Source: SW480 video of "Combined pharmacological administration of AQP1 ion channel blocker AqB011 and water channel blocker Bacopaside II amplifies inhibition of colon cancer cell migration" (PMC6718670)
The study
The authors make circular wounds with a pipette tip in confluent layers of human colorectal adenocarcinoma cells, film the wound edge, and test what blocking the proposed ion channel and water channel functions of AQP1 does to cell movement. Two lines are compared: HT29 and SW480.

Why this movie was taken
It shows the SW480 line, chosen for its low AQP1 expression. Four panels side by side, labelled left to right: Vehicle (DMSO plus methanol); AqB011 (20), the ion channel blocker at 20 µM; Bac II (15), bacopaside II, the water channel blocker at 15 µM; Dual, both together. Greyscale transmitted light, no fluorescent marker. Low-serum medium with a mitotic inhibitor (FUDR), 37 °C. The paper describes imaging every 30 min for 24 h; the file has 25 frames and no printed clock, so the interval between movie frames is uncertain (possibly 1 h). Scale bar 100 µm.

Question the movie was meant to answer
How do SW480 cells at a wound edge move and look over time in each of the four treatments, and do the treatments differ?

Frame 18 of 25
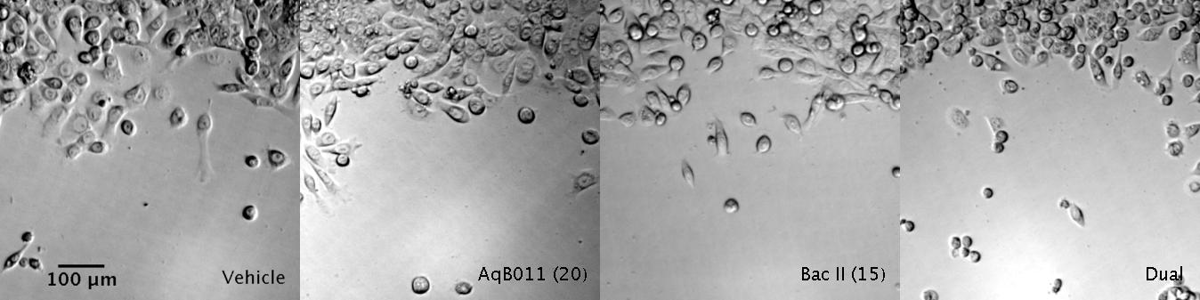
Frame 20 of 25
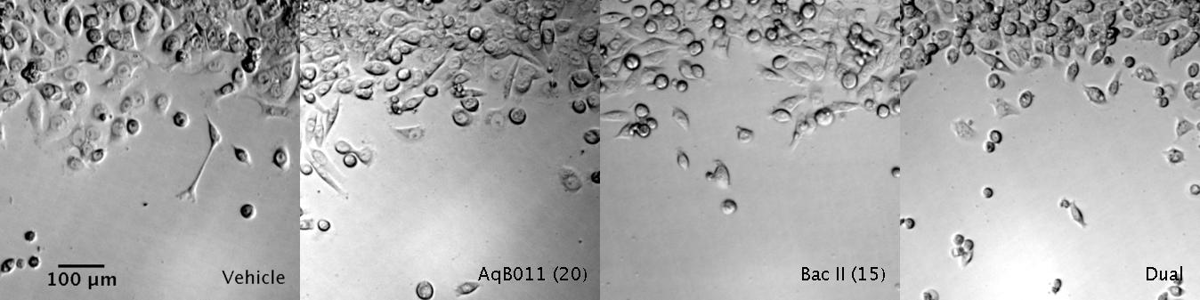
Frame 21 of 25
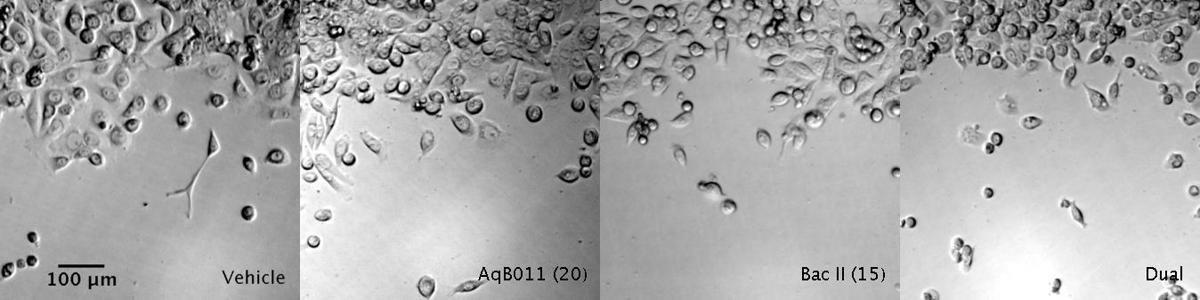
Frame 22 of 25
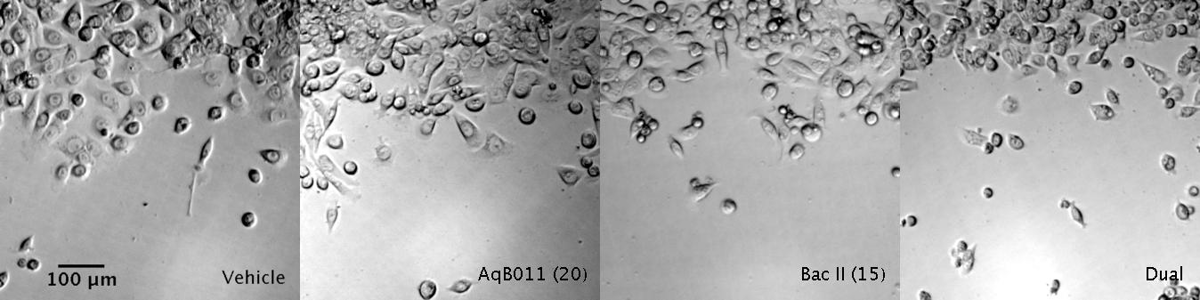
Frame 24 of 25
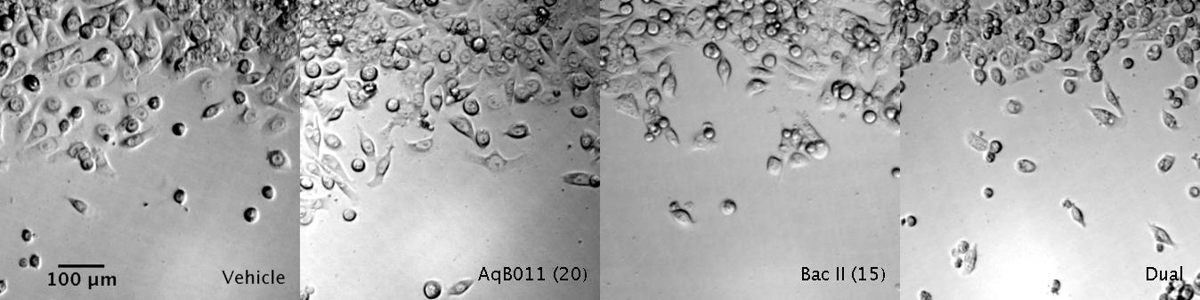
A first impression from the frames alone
Two-stroke crawling: a long shaft grows first, then the body slides down it to a nearly fixed tip. The frames show one cell extending a slender process for several intervals while its nucleus lags. The tip forks, one arm is withdrawn, and the body then collapses onto the old tip position (about frames 22-24) before points regrow. Most neighbours instead use broad lamellae that are soon lost. Inference: extension and transport are separate phases, with adhesion held at the tip and myosin pulling the rear, resembling the saltatory movement known in some neurons and mesenchymal cells. This is unusual for a carcinoma line described as loosely epithelial, but it is one cell.

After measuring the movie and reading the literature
One cancer cell reaches out, then catches up
One untreated colon cancer cell stretched a long forked arm into the wound for several hours while its body lagged, then the far end stopped and the body caught up, rounding up short of the end and off to the side.

The evidence is one cycle in one cell, and the mechanism cannot be tested with this movie: it has no marker, no inhibitor of contraction and about one frame per hour. The check that could be made for a repeat went against the claim. Of two thin vehicle shafts that can be followed, one was followed by body catch-up; the other, about 130 µm long, was lost while its body moved only 9-24 µm per frame.

In the first cell the order of events is real. Between frames 16 and 21 the body-to-tip distance grows from 59 to 160 µm, the tip moving 23-42 µm per frame and the body 3-26. The tip forks; one arm is gone at frame 22. The other tip stays within 4 µm per frame through frame 23 while the body moves 19 and then 35 µm. Nearby debris moves at most 1 µm. Allowing for reading error, body speed is 18 µm/h before and 45 after, tip speed 32 and then 8.

The strong wording fails. The body also advances during extension. At frame 24 it rounds up 48 µm short of the former tip and 31 µm to the side, nearer the old fork, and goes on towards where the withdrawn arm ended. The decisive 79 µm step lies in one unsampled hour. Earlier the same cell moved 62 µm in an hour without a long leading shaft. Crops of the other treatments and HT29 showed no clear repeat, but an automatic screen found the known cell in only 2 of 5 control frames, so absence is not shown.

The best reading is ordinary stepwise mesenchymal crawling: reach, polarise, release the rear, round up, turn. The nearest paper opened describes this cycle as 'Discontinuous' migration in lung carcinoma cells; stall and jump on rear release and neuronal and Schwann cell sequences are related. A thin thread to a neighbour at frames 15-17 may add to the early lag. Held adhesion and myosin pulling remain inference.

The source paper already calls such slender, lobed-ended processes typical of SW480 controls, contrary to the first reader's 'unusual'. Figures 6, 7 and 8 give snapshots, nuclear tracks and mean speed, about 16 µm/h for SW480, not tip against body. What is left is a single described example of a known kind of movement, in one cell.

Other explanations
1. Dedicated neuron-like two-stroke programme, the body hauled down a held process. About 7%. For: long shaft, arm choice, tip arrest, a knob ahead of the body at f22. Against: body moves during extension, ends off the line and short of the tip, second shaft fails, same cell moves fast without a shaft. Needs fast imaging and myosin tests; not possible here.

2. Release of a tether as the main cause of the early lag. About 12%; can coexist with the best explanation. For: thin thread towards a neighbour at f15-17, rear remnant shortens at f18-19, body speed rises from 3-8 to 17 µm/h. Against: the largest step comes about 5 frames later; ownership of the thread is unresolved.

3. Failed protrusion with detachment, passive recoil and rounding. About 5%. For: round body at f24 off the line, tip remnant shifted 14 µm. Against: progressive shortening at f21-23 with a fixed tip.

4. Artefact: drift excluded by debris; identity swap at f23-24 under 2%, as no other cell disappears or enters nearby.

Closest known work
NEAREST: PMC4749554 (opened, passages). H1299 lung carcinoma cells on fibronectin; 'Discontinuous' mode cycles through lateral protrusion, polarisation, tail retraction, with protrusion and retraction decoupled and changes of direction; likened there to fibroblasts. Same: stepwise cycle and new direction after collapse in a carcinoma cell. Different: lung line, fast imaging, no single long forked shaft emphasised. Left as new: one described example in one SW480 cell, with arm loss and a tip pause before the body moves; no new mechanism.
PMC6414652 (opened, passages): long stall then jump on rear release in deformable fibres, carcinoma lines included; cites retraction-induced movement of fibroblasts on glass. Different: fibre recoil.
PMC7490296 (opened, passages): neuronal two-step migration, process first and body second. Different: neurons, repeated cycles.
PMC3522601 (opened, passages): Schwann cells; soma follows the adhered front process, though in bipolar cells nucleus and process advance together; myosin II tested. Different: glia.
PMC6070819 (opened, passages): SW480 time-lapse with bacopaside II; passages found concern vacuoles and growth, not this movement.
PMC11790904, PMC3972233: search openings only, not opened.

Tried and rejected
Automatic body and tip segmentation: merged in f16-18, body misplaced on the knob at f22; rough check only. Panel phase correlation for drift: dominated by moving cells, replaced by debris. Rounded cell at (247,212) as a fixed marker: moves about 7 µm per frame itself. Debris centroid at f25: another cell too close.
Shape screen for long detached cells in all panels: the first run gave no output; the faster rerun found the focal cell in only 2 of 5 control frames (f21, f23) and mostly picked up labels, debris and halos, so its lack of comparable hits is not evidence of absence.
Enlarged crops of AqB011, Bac II and Dual: no clear long-shaft stall and catch-up seen, not a systematic count. Ten searches found no paper describing this cycle in SW480; not proof of absence.

